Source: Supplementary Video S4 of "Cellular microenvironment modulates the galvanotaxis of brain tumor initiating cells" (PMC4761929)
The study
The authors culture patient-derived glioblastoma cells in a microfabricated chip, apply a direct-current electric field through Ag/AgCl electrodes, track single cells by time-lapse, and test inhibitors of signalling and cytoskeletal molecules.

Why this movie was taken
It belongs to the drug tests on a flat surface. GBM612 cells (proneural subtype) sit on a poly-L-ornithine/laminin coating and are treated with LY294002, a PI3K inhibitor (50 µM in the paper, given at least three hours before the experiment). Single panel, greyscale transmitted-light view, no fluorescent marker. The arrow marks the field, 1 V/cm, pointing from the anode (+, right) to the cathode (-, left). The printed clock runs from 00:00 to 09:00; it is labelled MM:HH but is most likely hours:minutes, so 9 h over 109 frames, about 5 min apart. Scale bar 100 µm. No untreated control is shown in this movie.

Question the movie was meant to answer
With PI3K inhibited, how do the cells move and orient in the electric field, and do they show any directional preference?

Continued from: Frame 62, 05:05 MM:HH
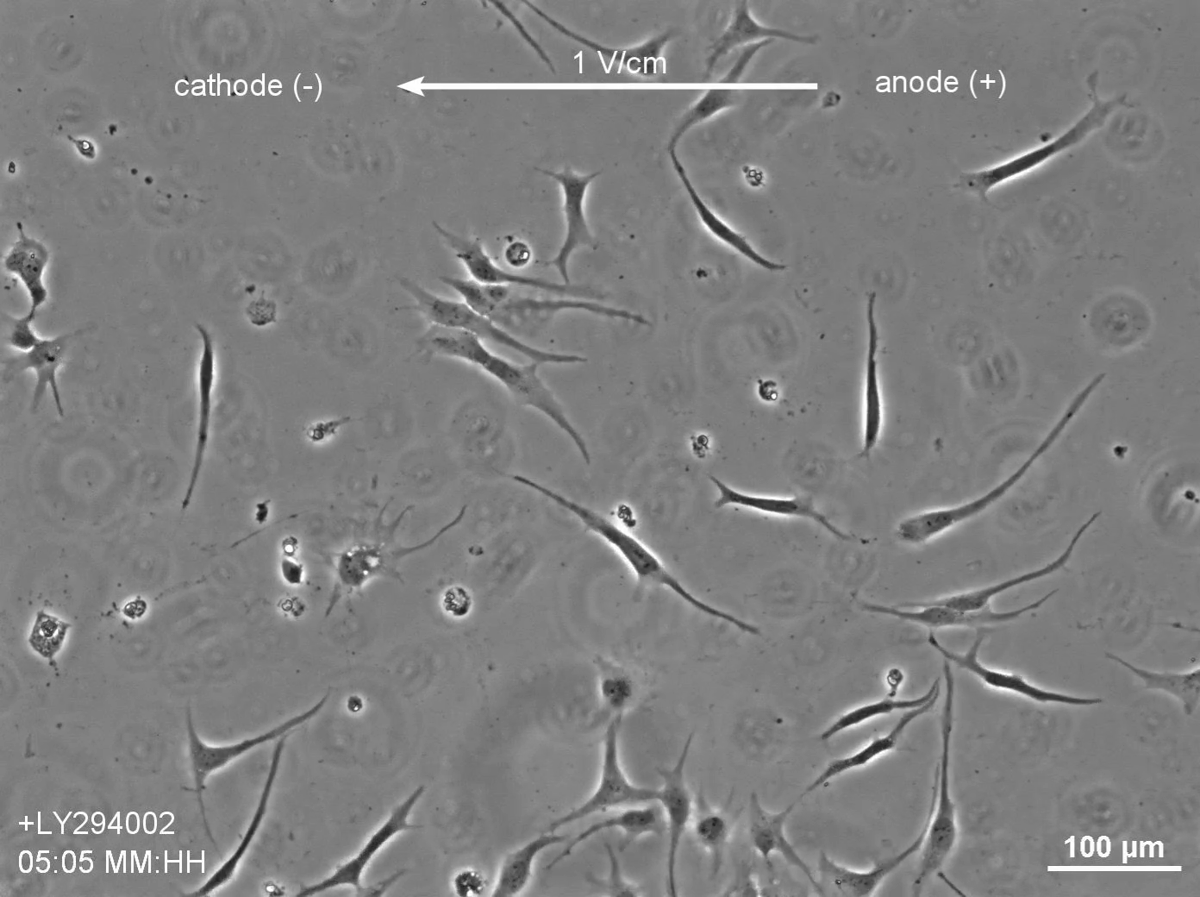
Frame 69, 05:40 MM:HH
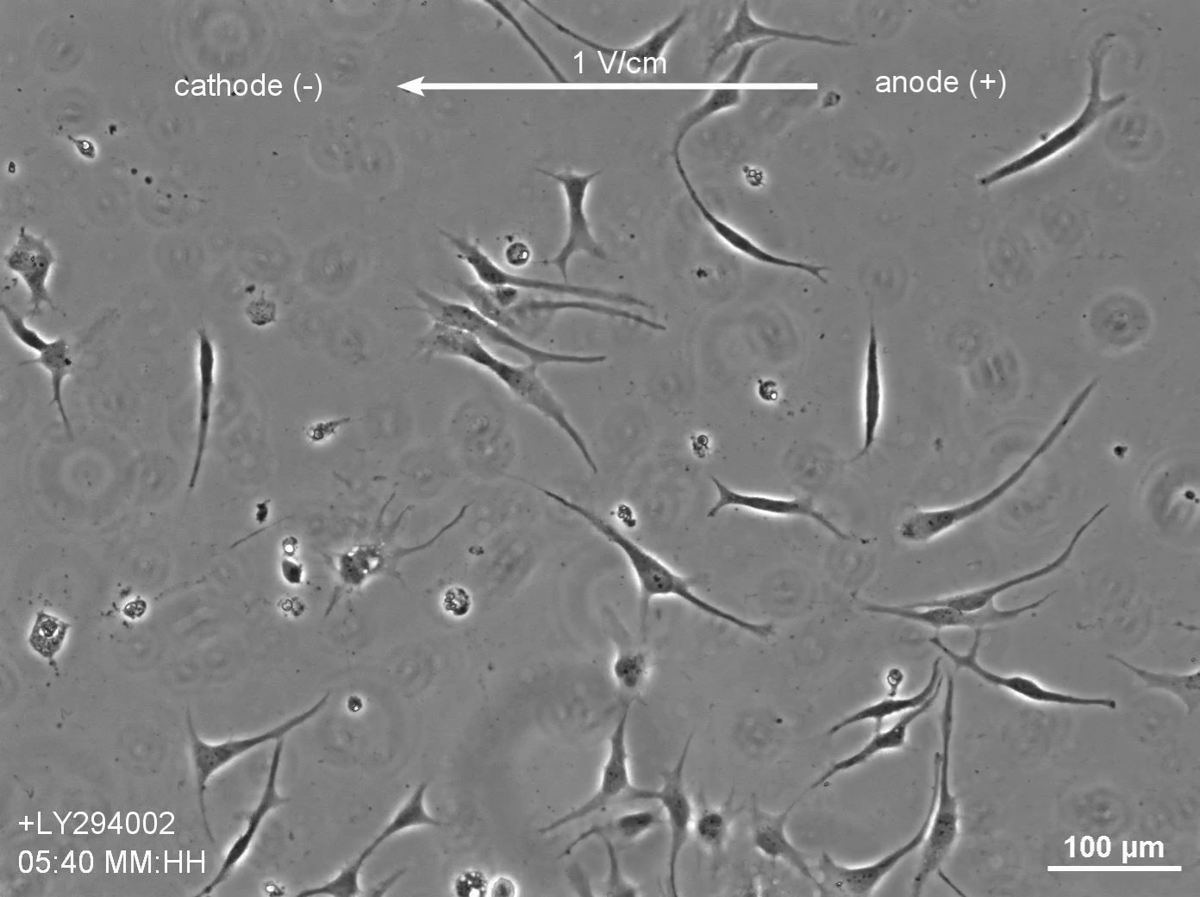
The anodal bias persists under LY294002, but this interval is mostly front growth with slower rears. The spindle below the upper pair pushes its tip about 30–35 µm anodeward and forks it, while its rear stays joined to its neighbour; the stacked cells of the cathode-side cluster likewise lengthen, led by the uppermost. Probably actin-driven protrusion is outrunning myosin-dependent rear release. The central bipolar cell advances about 10–15 µm.

In the upper anode-side cell, the forked front now favours a branch growing about 30 µm across the field, as its rear foot narrows and pulls in. The cross-field spindle that had been lengthening retracts about 20 µm, so that gain was transient.

At the cathode edge, one daughter loses its neighbour contact and elongates, and its star-shaped sister extends one process across the field, an early sign of polarisation. At the lower edge a cell appears as a smooth refractile sphere, probably in mitosis. The dark lobed cell nearer the lower edge shifts about 15 µm anodeward and across the field, so it is still motile; the cell that rounded below centre at 01:40 stays fixed and shows no sign of recovery.

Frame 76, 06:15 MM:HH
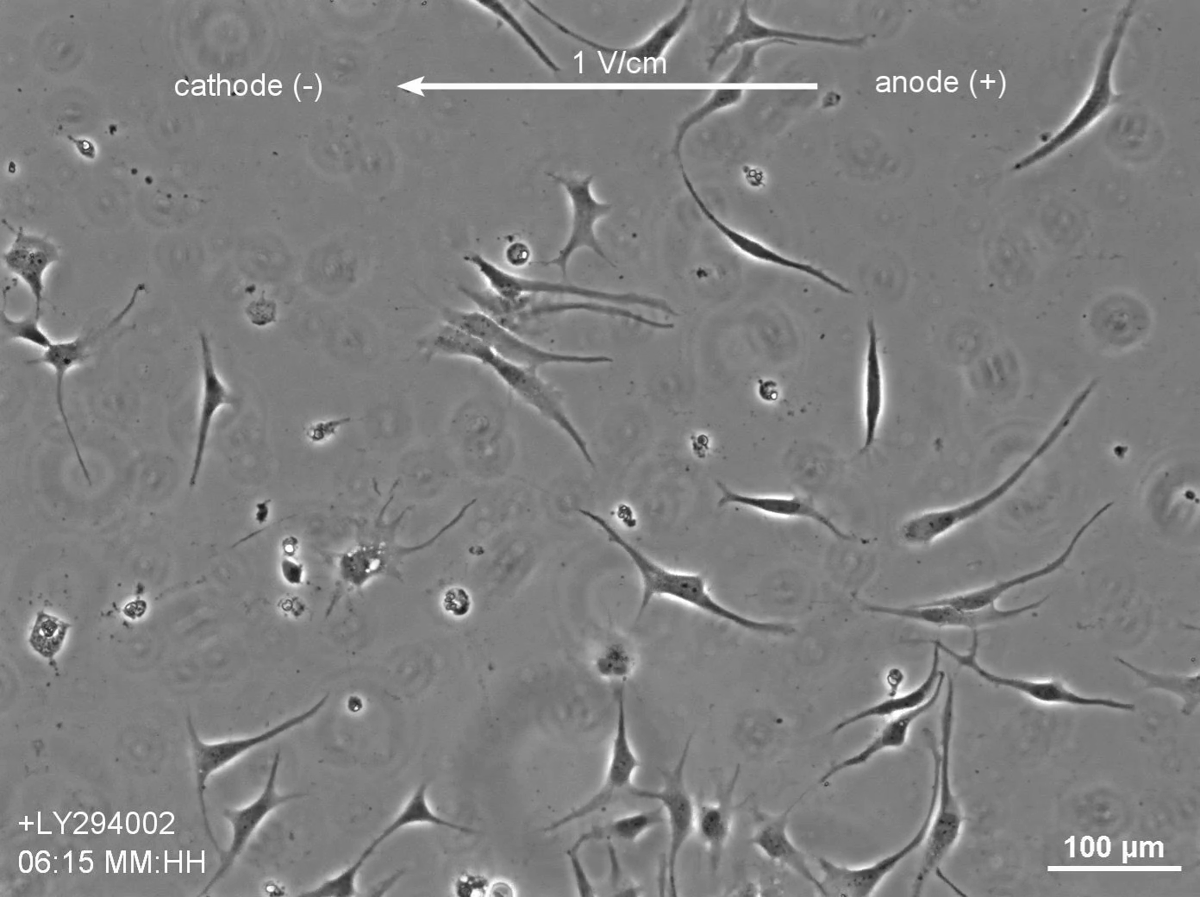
Rear release now catches up with front growth in several anode-directed cells. The central bipolar cell withdraws its cathode-side tail by about 40–45 µm while its soma and front advance only about 20 µm, fitting tension that accumulates during protrusion and then breaks old adhesions. The upper two stacked cells of the cathode-side cluster also pull in tails and advance fronts, though the lowest barely moves. The spindle below the upper pair resolves its forked tip into one front and gains about 20 µm.

Three cells near the cathode and lower edge bud or lengthen anode-facing processes, including the steep spindle that had previously glided along its own axis. This suggests local actin assembly can still start a new front under LY294002, although none yet leads migration. In the upper anode-side cell, the cross-field branch wins as its rival shrinks.

The star-shaped daughter extends two processes, so it remains unpolarised. The dark lobed cell below the central one loses its thin process around 06:15 and shifts back cathodeward, so its earlier displacement was not sustained migration.

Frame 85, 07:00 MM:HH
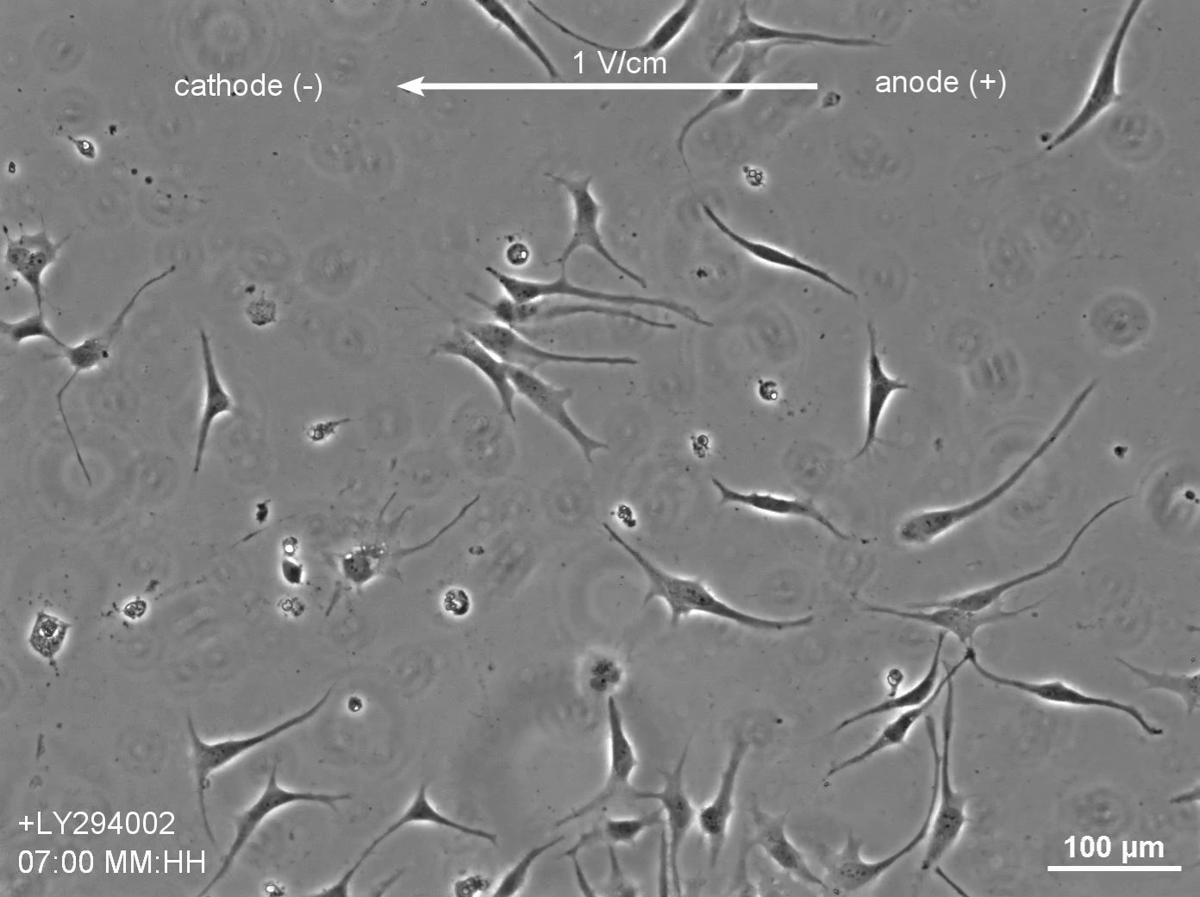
Cells under LY294002 can still open an anode-facing front on their flank, not only extend an existing end. The cross-field spindle near the anode shows this best: around 06:40 a bud appears at mid-body, and by 07:00 it is a pointed process with the soma bulging into it. Local Rac–actin protrusion has probably begun to challenge the old axis, although both old tips remain anchored. Near the cathode, a lower cell lengthens its anode-facing process by about 30 µm while an older one shrinks, so the early bud noted there is becoming a dominant front.

Established migrants keep releasing their rears. The spindle below the upper pair frees its tail from its neighbour and retracts about 30 µm with little frontal gain; the central bipolar cell shifts both ends about 15–20 µm. The lowest stacked “cell” of the cathode-side cluster now resolves into two bodies without visible rounding, so it was probably two overlapping cells. The star-shaped daughter still keeps two opposed processes.

At the lower edge, the sphere first seen around 05:40 slips to the edge of the view, and from about 06:40 an elongated cell spreads out there toward the anode. This is probably the exit from mitosis, with any sister out of view.

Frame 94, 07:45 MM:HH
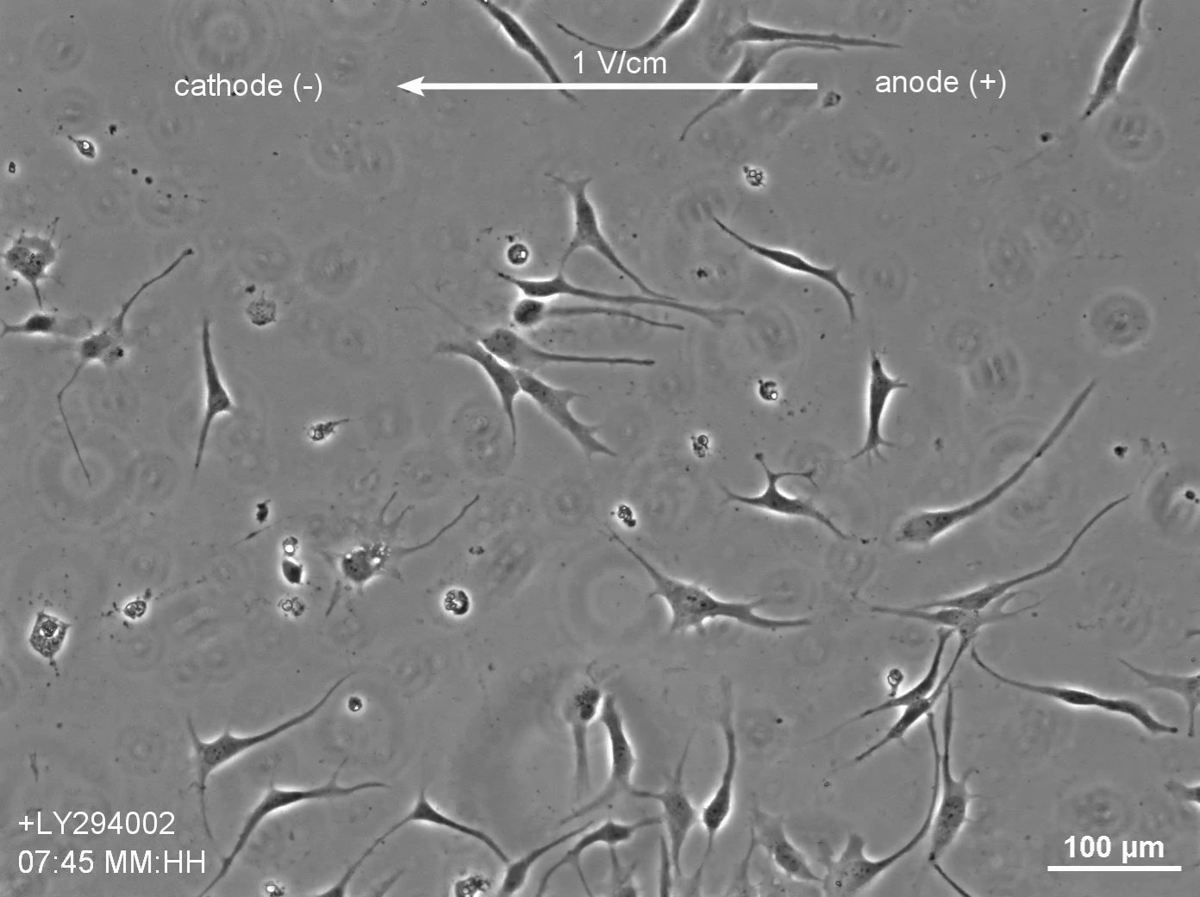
LY294002-treated cells are still biased toward the anode, but single cells now reopen the choice of front. In the short spindle just above the central bipolar cell, a flank bud appears around 07:15, grows into a stalk across the field and by 07:30 forks into opposed arms, one facing each electrode. New actin fronts are evidently competing, and the field has not yet decided between them. The central bipolar cell's front stalls while its soma broadens and buds.

In the cross-field spindle near the anode, one old tip pulls in by about 20 µm, late and fairly quickly, fitting adhesion failure under tension. Its anode-side bud persists without lengthening, so it does not yet lead.

Elsewhere the uppermost cell of the cathode-side cluster and a lower cathode-side cell extend about 25–30 µm anodeward, and two cells near the lower anode side draw in their cathode-side tails.

The dark lobed cell nearer the lower edge extends a broad process across the field from about 07:25, so this loosely attached cell can rebuild adhesion. The cell that rounded below centre at 01:40 remains a shrunken, vesiculated sphere in the same place, which upholds the death reading.

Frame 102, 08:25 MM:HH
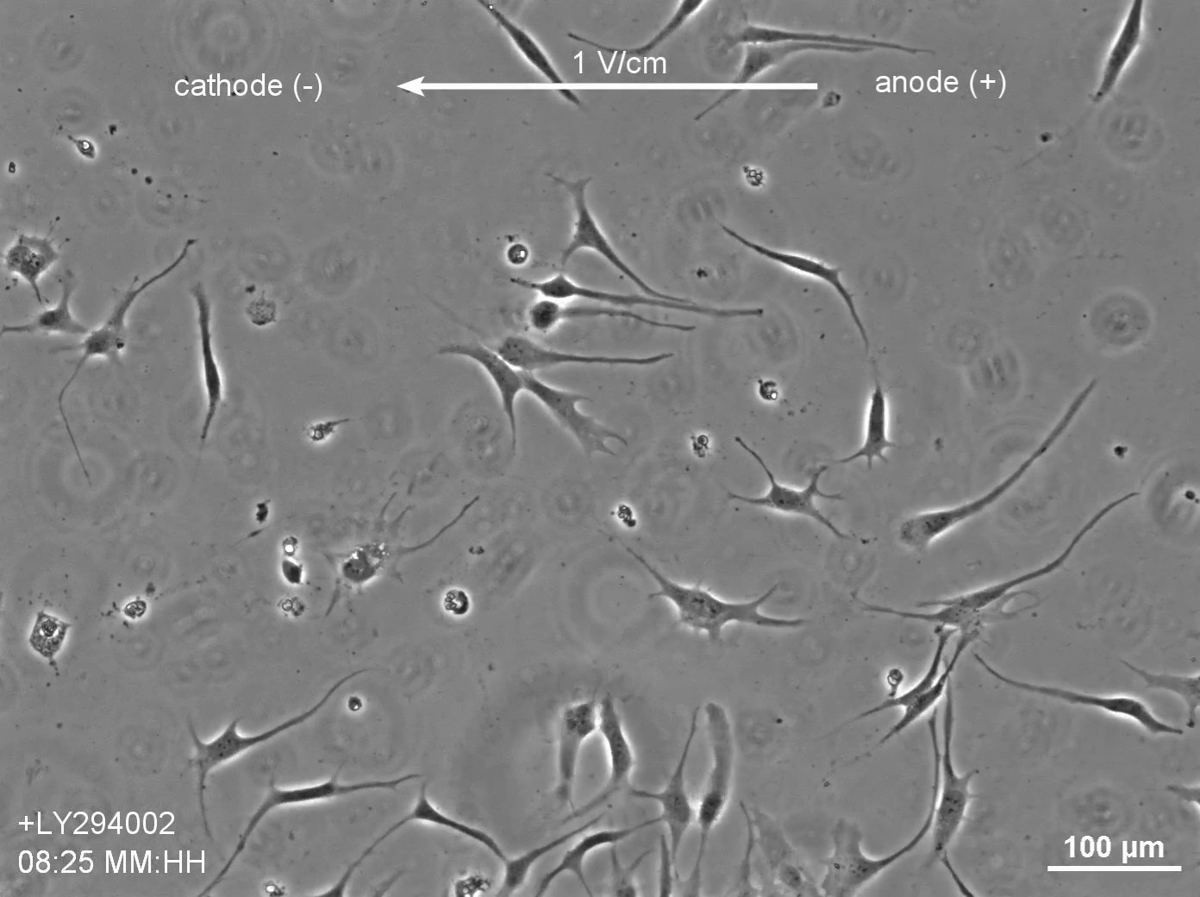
Contact and intrinsic polarity are overriding the field in some LY294002-treated cells. The migrating spindle that earlier freed itself from the upper pair has turned its front across the field; this process lengthens by about 20 µm and nears the tip of the cross-field spindle around 08:00. Between about 08:05 and 08:20 that spindle retracts this end by about 20 µm and loses its anode-facing bud, leaving a thin thread between them. Contact-induced repulsion, with local Rac loss and Rho-driven contraction, is plausible, but spontaneous collapse is possible. The steep spindle near the cathode also absorbs its bud and glides about 20–25 µm along its old axis.

Elsewhere the anodal bias persists: the stacked cells of the cathode-side cluster shift fronts and somata about 10–15 µm, and the upper pair and a lower cathode-side cell extend about 25 µm. The central cell's soma catches up with its stalled front.

The short spindle's forked stalk resolves into separate processes; the anode-side one is thicker, but neither dominates. The dark lobed cell nearer the lower edge flattens further along its new process.

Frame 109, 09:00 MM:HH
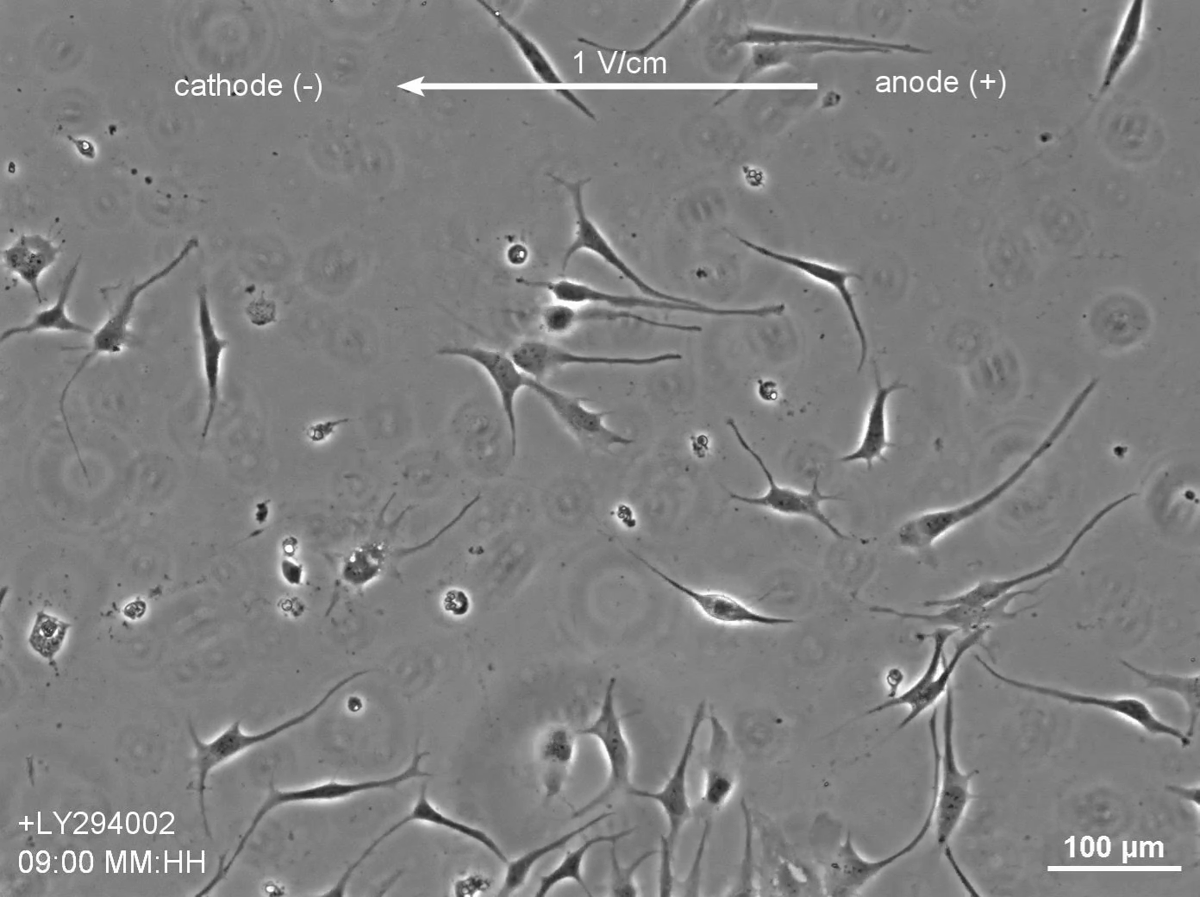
The cells are still advancing toward the anode at nine hours under LY294002, though individual fronts keep being reset. The stacked cells of the cathode-side cluster carry fronts and somata forward by about 5–15 µm, and the lower of the upper pair draws in its cathode-side foot by roughly 20 µm while its anode-side front holds.

The central cell streamlines abruptly. It still has side spikes at 08:45, then loses them and its upper anode-side branch by 09:00, leaving a narrow, refractile spindle with its soma about 10 µm further anodeward. Rising myosin tension and side-adhesion loss could do this; early mitotic rounding is possible.

Two cells near the anode reopen anode-facing fronts: the migrating spindle that had turned across the field buds at its bend, and the cross-field spindle forks the end that recently collapsed, so that retraction was not lasting. The latter also throws out a long cathode-facing process from its other end around 08:45 and withdraws most of it by 09:00. The short spindle instead shortens its anode-side arm and lengthens the opposing one.

Overall, the inhibitor leaves motility and a clear anodal bias among the cells that move. Untreated GBM612 cells in the paper's companion movie also head mainly for the anode at the same field, so LY294002 has not reversed the direction here; a single movie of each cannot show whether it weakened the response.

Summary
GBM612 cells grip laminin, push out an actin-driven process, and pull the soma and tail after it. LY294002 did not abolish this cycle. At 00:00 the polarised cells pointed in many directions. Process growth hinted at an anodal bias by 00:55, some somata followed by 02:35, and fronts, bodies and rears advanced together from 03:30. By 09:00 the central bipolar cell's soma had moved roughly 160 µm anodeward, and the mobile cell that began as the lowest of the anode-side stack nearly 190 µm. Attached debris stayed put, arguing against stage drift.

The response was mixed: the long curved cell stayed in place, and a steep spindle near the cathode glided mainly across the field. From about 06:40, flank buds and forks repeatedly reopened the choice of front. Cells also divided and respread: one near the top at 01:15–01:40, and two more around 04:40–05:05, with both daughters visible each time. Two further spheres, at the upper and lower edges, probably also completed mitosis partly out of view. The cell that rounded below centre at 01:40 never divided, moved or respread and was probably dead; a separate, loosely attached lobed cell nearer the lower edge respread after 07:25. The molecular steps, probably Rac-driven protrusion and myosin-driven release, are inferred.

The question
Treated cells still move, and most mobile ones migrate toward the anode, against the drawn arrow: with somata followed through time, about nine in ten track segments that moved faster than 4 µm/h ended closer to the anode, at a mean net speed near 9 µm/h. The 00:00, 02:35, 05:05 and 09:00 frames show this best, through the central cell, the undivided spindle that passes the dividing cell's daughter, and the cathode-side cluster. Orientation is weaker: several cells remain steep, multipolar or stationary, and some briefly extend cathodeward.

The movie therefore answers partly. In the paper's companion movie, untreated GBM612 cells at 1 V/cm also go mainly anodeward (about 80–85% of mobile track segments), but show little preference during the preceding 0.5 V/cm. So LY294002 did not reverse or abolish the response here, and no weakening is obvious between these two movies, which differ in cell density and field history. A later review of the evidence reports that the authors' pooled data showed less anodal migration with PI3K inhibited, with overall motility unaffected (PMC9027426); this single movie cannot show that. It lacks a no-field or field-reversal test, and it does not show how completely PI3K was inhibited.

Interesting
1. The daughters of the 01:40 division diverge. One slides off its neighbour and its soma moves about 80 µm anodeward by 09:00, also crossing the field; the other stays near its birthplace, although it grows an anode-facing process. Unequal inheritance of polarity or adhesion machinery, or neighbour contact, could explain this. Confidence: moderate for the behaviour, low for the cause. Test: track many sister pairs with nuclear and paxillin reporters.

2. Migration is often stepwise: a thin process leads, then the tail releases in a burst, as in the central cell around 03:30 and 06:15. This resembles the saltatory migration of neural progenitors. Confidence: moderate. Test: image myosin and adhesions, and apply a ROCK inhibitor or blebbistatin.

3. The long curved cell keeps an elongated, asymmetric shape for nine hours without moving. Shape polarity may thus be separable from motility, perhaps through strong adhesion or a quiescent state. Confidence: high for immobility, low for mechanism. Test: measure adhesion turnover and cell-state markers, and vary laminin density.

